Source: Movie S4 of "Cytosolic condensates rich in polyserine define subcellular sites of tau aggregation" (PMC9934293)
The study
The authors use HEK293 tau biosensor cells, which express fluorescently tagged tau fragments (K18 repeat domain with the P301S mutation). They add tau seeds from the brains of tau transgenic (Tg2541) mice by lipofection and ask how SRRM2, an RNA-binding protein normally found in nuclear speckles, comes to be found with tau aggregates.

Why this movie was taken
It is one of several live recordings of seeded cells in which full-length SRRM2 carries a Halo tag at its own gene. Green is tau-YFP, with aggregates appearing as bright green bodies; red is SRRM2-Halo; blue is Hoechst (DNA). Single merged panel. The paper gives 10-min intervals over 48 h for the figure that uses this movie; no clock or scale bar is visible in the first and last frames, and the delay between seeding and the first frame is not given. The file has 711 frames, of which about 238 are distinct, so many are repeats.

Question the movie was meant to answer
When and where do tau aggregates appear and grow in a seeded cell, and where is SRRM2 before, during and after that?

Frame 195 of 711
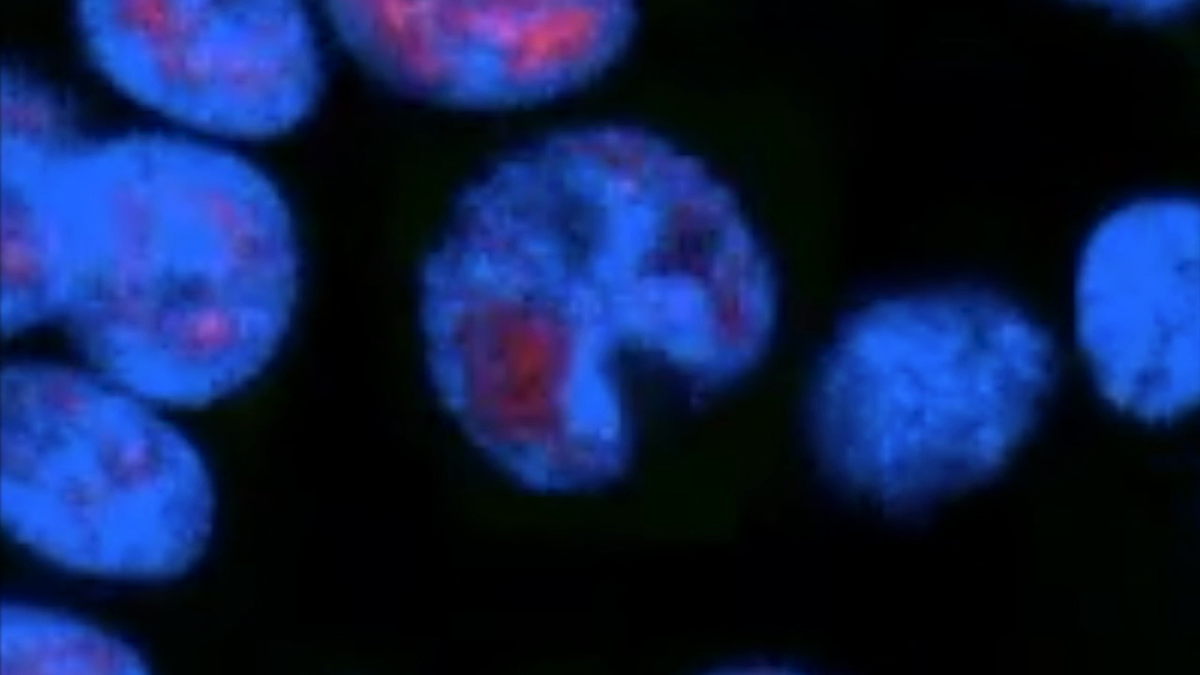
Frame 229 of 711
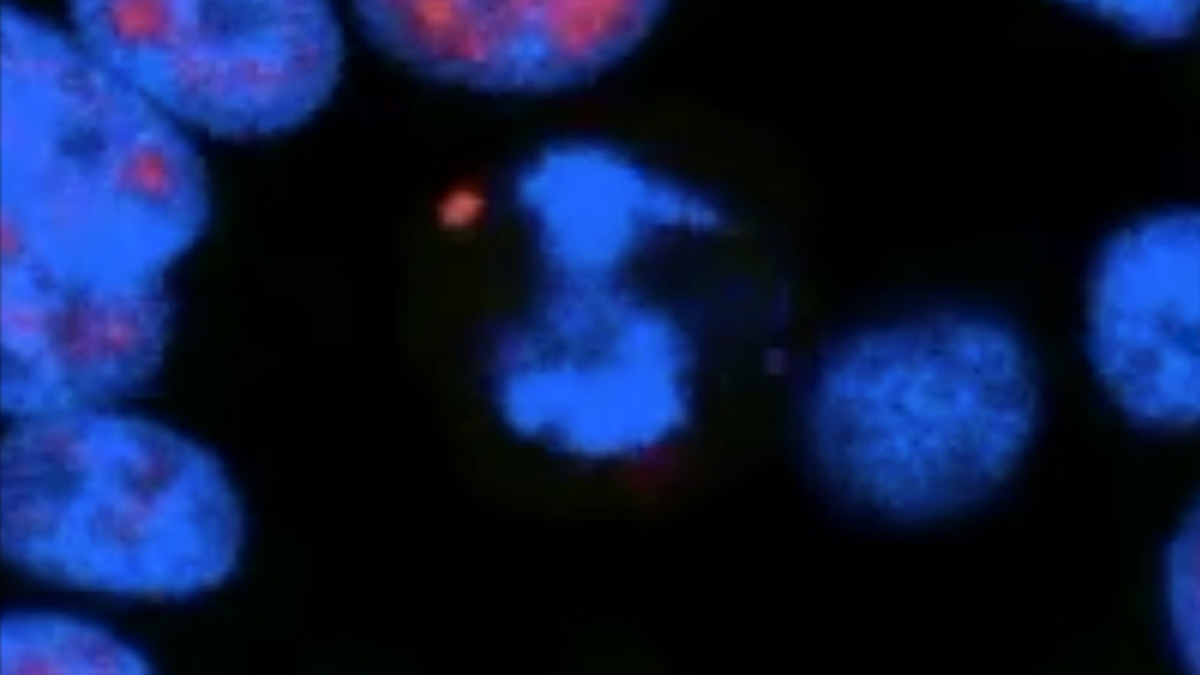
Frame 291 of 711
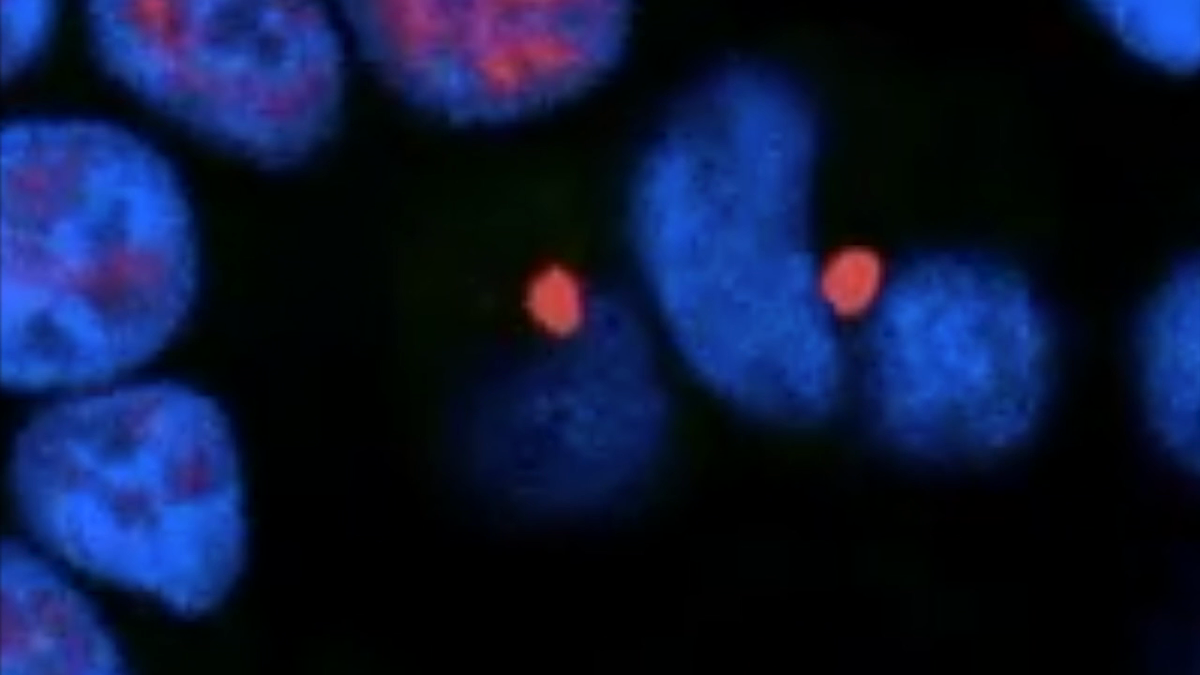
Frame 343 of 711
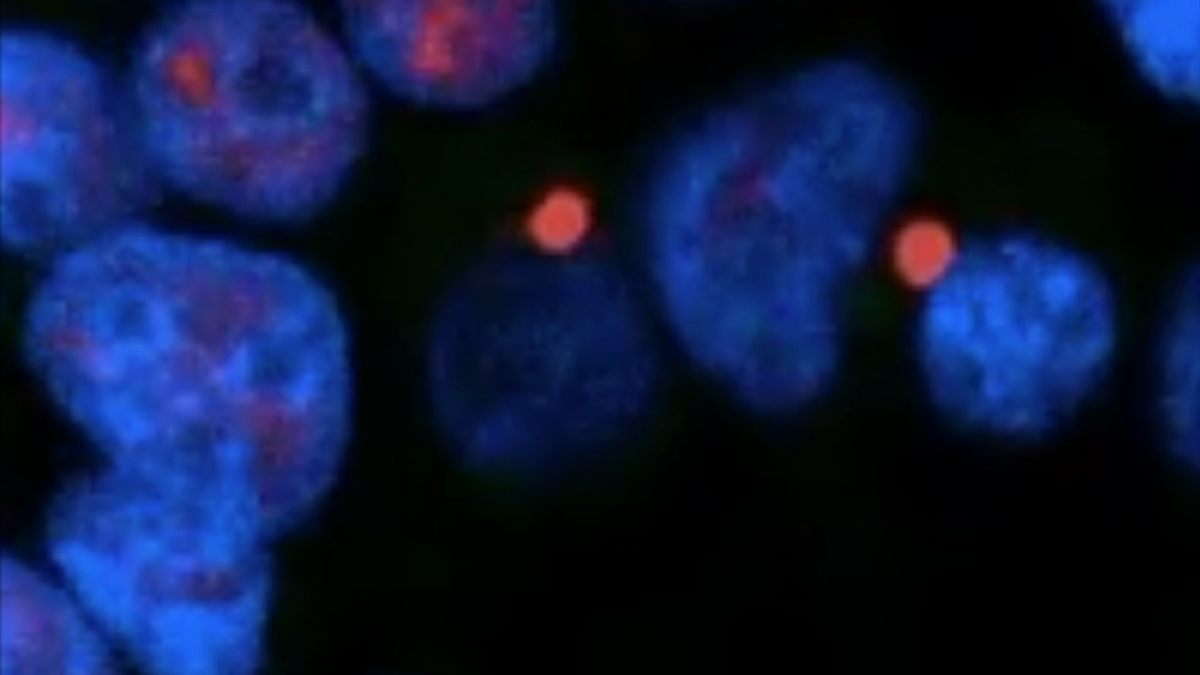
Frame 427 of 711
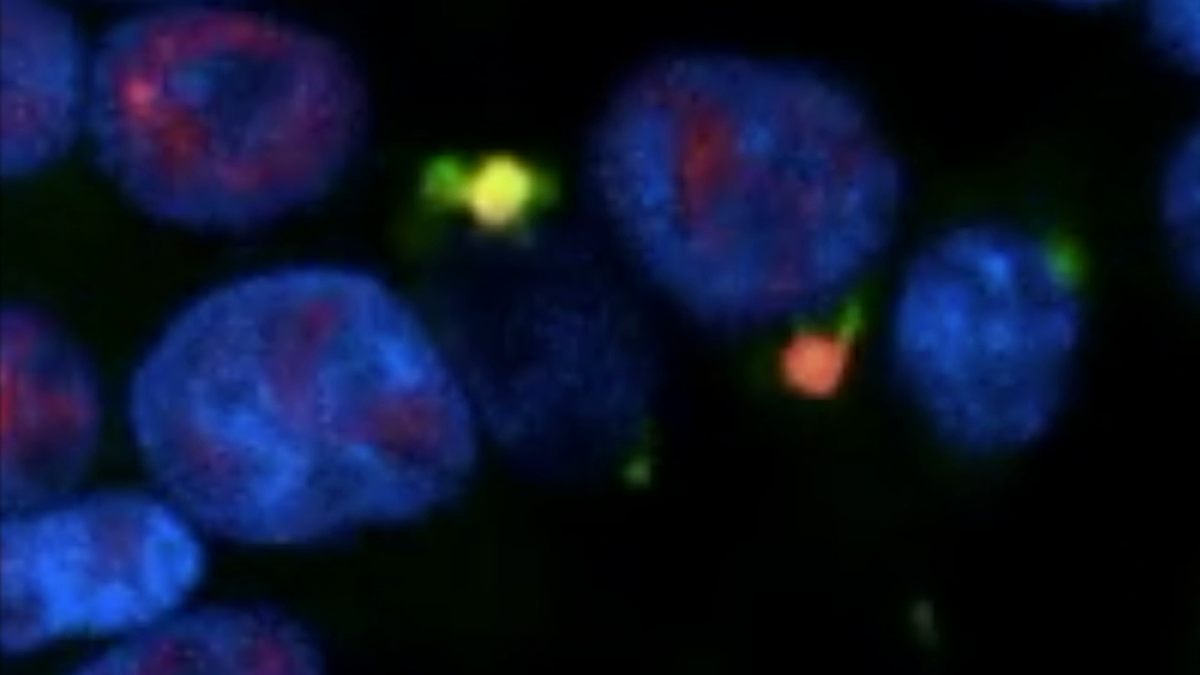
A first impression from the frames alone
Mitosis-born SRRM2 bodies fail to dissolve and hours later become the sites where the brightest tau accumulates. Seen: SRRM2 spots appear outside the chromosomes during mitosis (224-244). They enlarge after division while both new nuclei lack clear speckles (264-305), stay compact, and gain detectable tau only later (first body near 366, second weakly near 406). Known: mitotic interchromatin granules normally dissolve when speckles re-form. Inference: a faulty mitotic exit may leave a long-lived condensate that concentrates tau or holds seeds, making mitosis a time window for co-aggregation. Seeds or assemblies below detection could already be present, so the order of visible signals does not prove cause.

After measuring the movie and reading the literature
Tau gathers late on leftover mitotic protein droplets
In one dividing cell given tau seeds, two droplets of the nuclear protein SRRM2 appeared during mitosis, stayed in the cytoplasm for about 8 to 9 hours and then gathered visible tau; the paper already shows this event, and a later paper from the same line of work reports seeds inside such droplets.

The causal part of this finding is untested: the files hold no unseeded divisions, no labelled seeds and no experiment that dissolves the bodies. What can be checked is the order of events.

When a cell divides, nuclear speckles come apart and some of their proteins gather in cytoplasmic droplets, the mitotic interchromatin granules, before returning to the new nuclei. The first reader noticed two SRRM2 bodies that did not return and later carried tau.

Both bodies (2 of 2, one cell) behave so. SRRM2 is diffuse at frames 199-203, one compact body appears at 207, and a second is sharp by 243. Both enlarge to about frame 290. Green/red stays near 0.35, a display constant, then rises at frame 357 in the first and 405 in the second, about 8.4 and 9.0 hours after each was first measured. SRRM2 patches are back in the right-hand nucleus by about then.

The "brightest tau" claim fails for the second body: a separate aggregate arrives beside it at frames 447-471, and at 495 the tau index is 71 in the body and 207 next to it. The first body is too near saturation to rank.

Across films, late tau on a leftover mitotic body is seen on four bodies in three of four granule-bearing cells. In S1 most granules vanish as speckles re-form, a large one survives and turns green from about frame 144. In S5, judged by eye, one body gains a green stripe roughly a day later. S7 goes against a required delay: tau is on a PNN granule during or just after mitosis and the other granules disappear. S2 and S3 show bodies without mitosis and cannot test it.

The source paper reports the event. Figure 4C shows these two granules with tau arriving later, and 25.5% of 51 SRRM2-positive aggregates are attributed to such granules; Figure S3B shows the PNN version. PMC12926022 reports labelled seeds inside these granules before local tau growth, which supports the reader's "holds seeds" idea.

Not in the text I read is why a few granules survive. Irregular division in S4, and single large or lobed nuclei in S1 and S7, fit a faulty exit from mitosis; but S7's other granules dissolved all the same. Large droplets being slow to dissolve, or hidden seed stabilising them, fit as well. These are chosen cells in one plane. The finding is mainly a correct rediscovery of the paper's own result, with a measured lag added.

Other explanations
1. Faulty mitotic exit makes the body long-lived. For: S4 division is irregular; S1 and S7 cells also appear to end with one large or lobed nucleus in this plane (3 of 4 MIG cells; S5's nuclei could not be followed). Against: in S7 the exit looks abnormal yet the other granules dissolved; one optical plane, chosen cells, no count of normal divisions; S2 shows a stable body without division during its 1.4 h. Probability 0.2 as the main cause; untested.
2. Size or fusion decides: large fused MIGs outlast small ones. For: in S1 the largest is the survivor; S4 and S5 bodies are large. Against: one clear within-cell comparison only. Probability 0.45, compatible with the best explanation; untested.
3. Hidden seed or tau was in the body from the start and stabilised it. For: labelled seeds in MIGs. Against: green/red is flat before onset, though unlabelled mouse seed would be invisible. Probability 0.4; untested.
4. Tau formed elsewhere and docked. For: seen for part of the aggregate beside body 2. Against: body 1 and S1 brighten in place. Probability 0.1 for body 1, 0.4 as a contributor for body 2.
5. Display crosstalk. Explains the constant orange tint before tau (about 0.35), not the rise. Probability below 0.03.

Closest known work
Nearest: PMC9934293 (source, opened). Same event, same movie, Fig. 4C. Left as new here: only the measured lag and the note that a minority of MIGs survives.
PMC12926022 (J Biol Chem 2025, passages opened): labelled tau seeds sit in SRRM2+ and PNN+ MIGs and cytoplasmic speckles, then tau grows there. This is the reader's proposed seed-label test. No account of delayed MIG dissolution in the passages read.
PMC12934672 (bioRxiv 2026, passages opened): nuclear tau aggregates mostly form without mitosis; nuclear, not cytoplasmic, tau.
PMC7671692 and PMC8243890: title and opening only, not opened; background on SRRM2.
Searches on DYRK3 and mitotic dissolution returned no closer paper; DYRK3 control of mitotic condensates is a lead from memory only.

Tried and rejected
Absolute green in the bodies before onset: rejected as tau evidence, because green/red is the constant display colour of the Halo channel. First red-blob threshold: picked up neighbouring nuclei, replaced by a blue-corrected tracker. Automatic S5 track: usable to about frame 148 (green/red 0.29-0.34), then jumped to a neighbouring yellow aggregate; its onset test returned nothing and its shape ratios are discarded. By eye, the round S5 body became tapered at about 204-228 before a green stripe at 234; one case, not scored. S1 track after frame 159 may have switched bodies and is not used; the S1 MIG count also varies with focus and includes false spots (2-6 late on). Nuclear segmentation before frame 301 merged neighbours. Brightness of tau on against off body 1: not ranked (saturation).

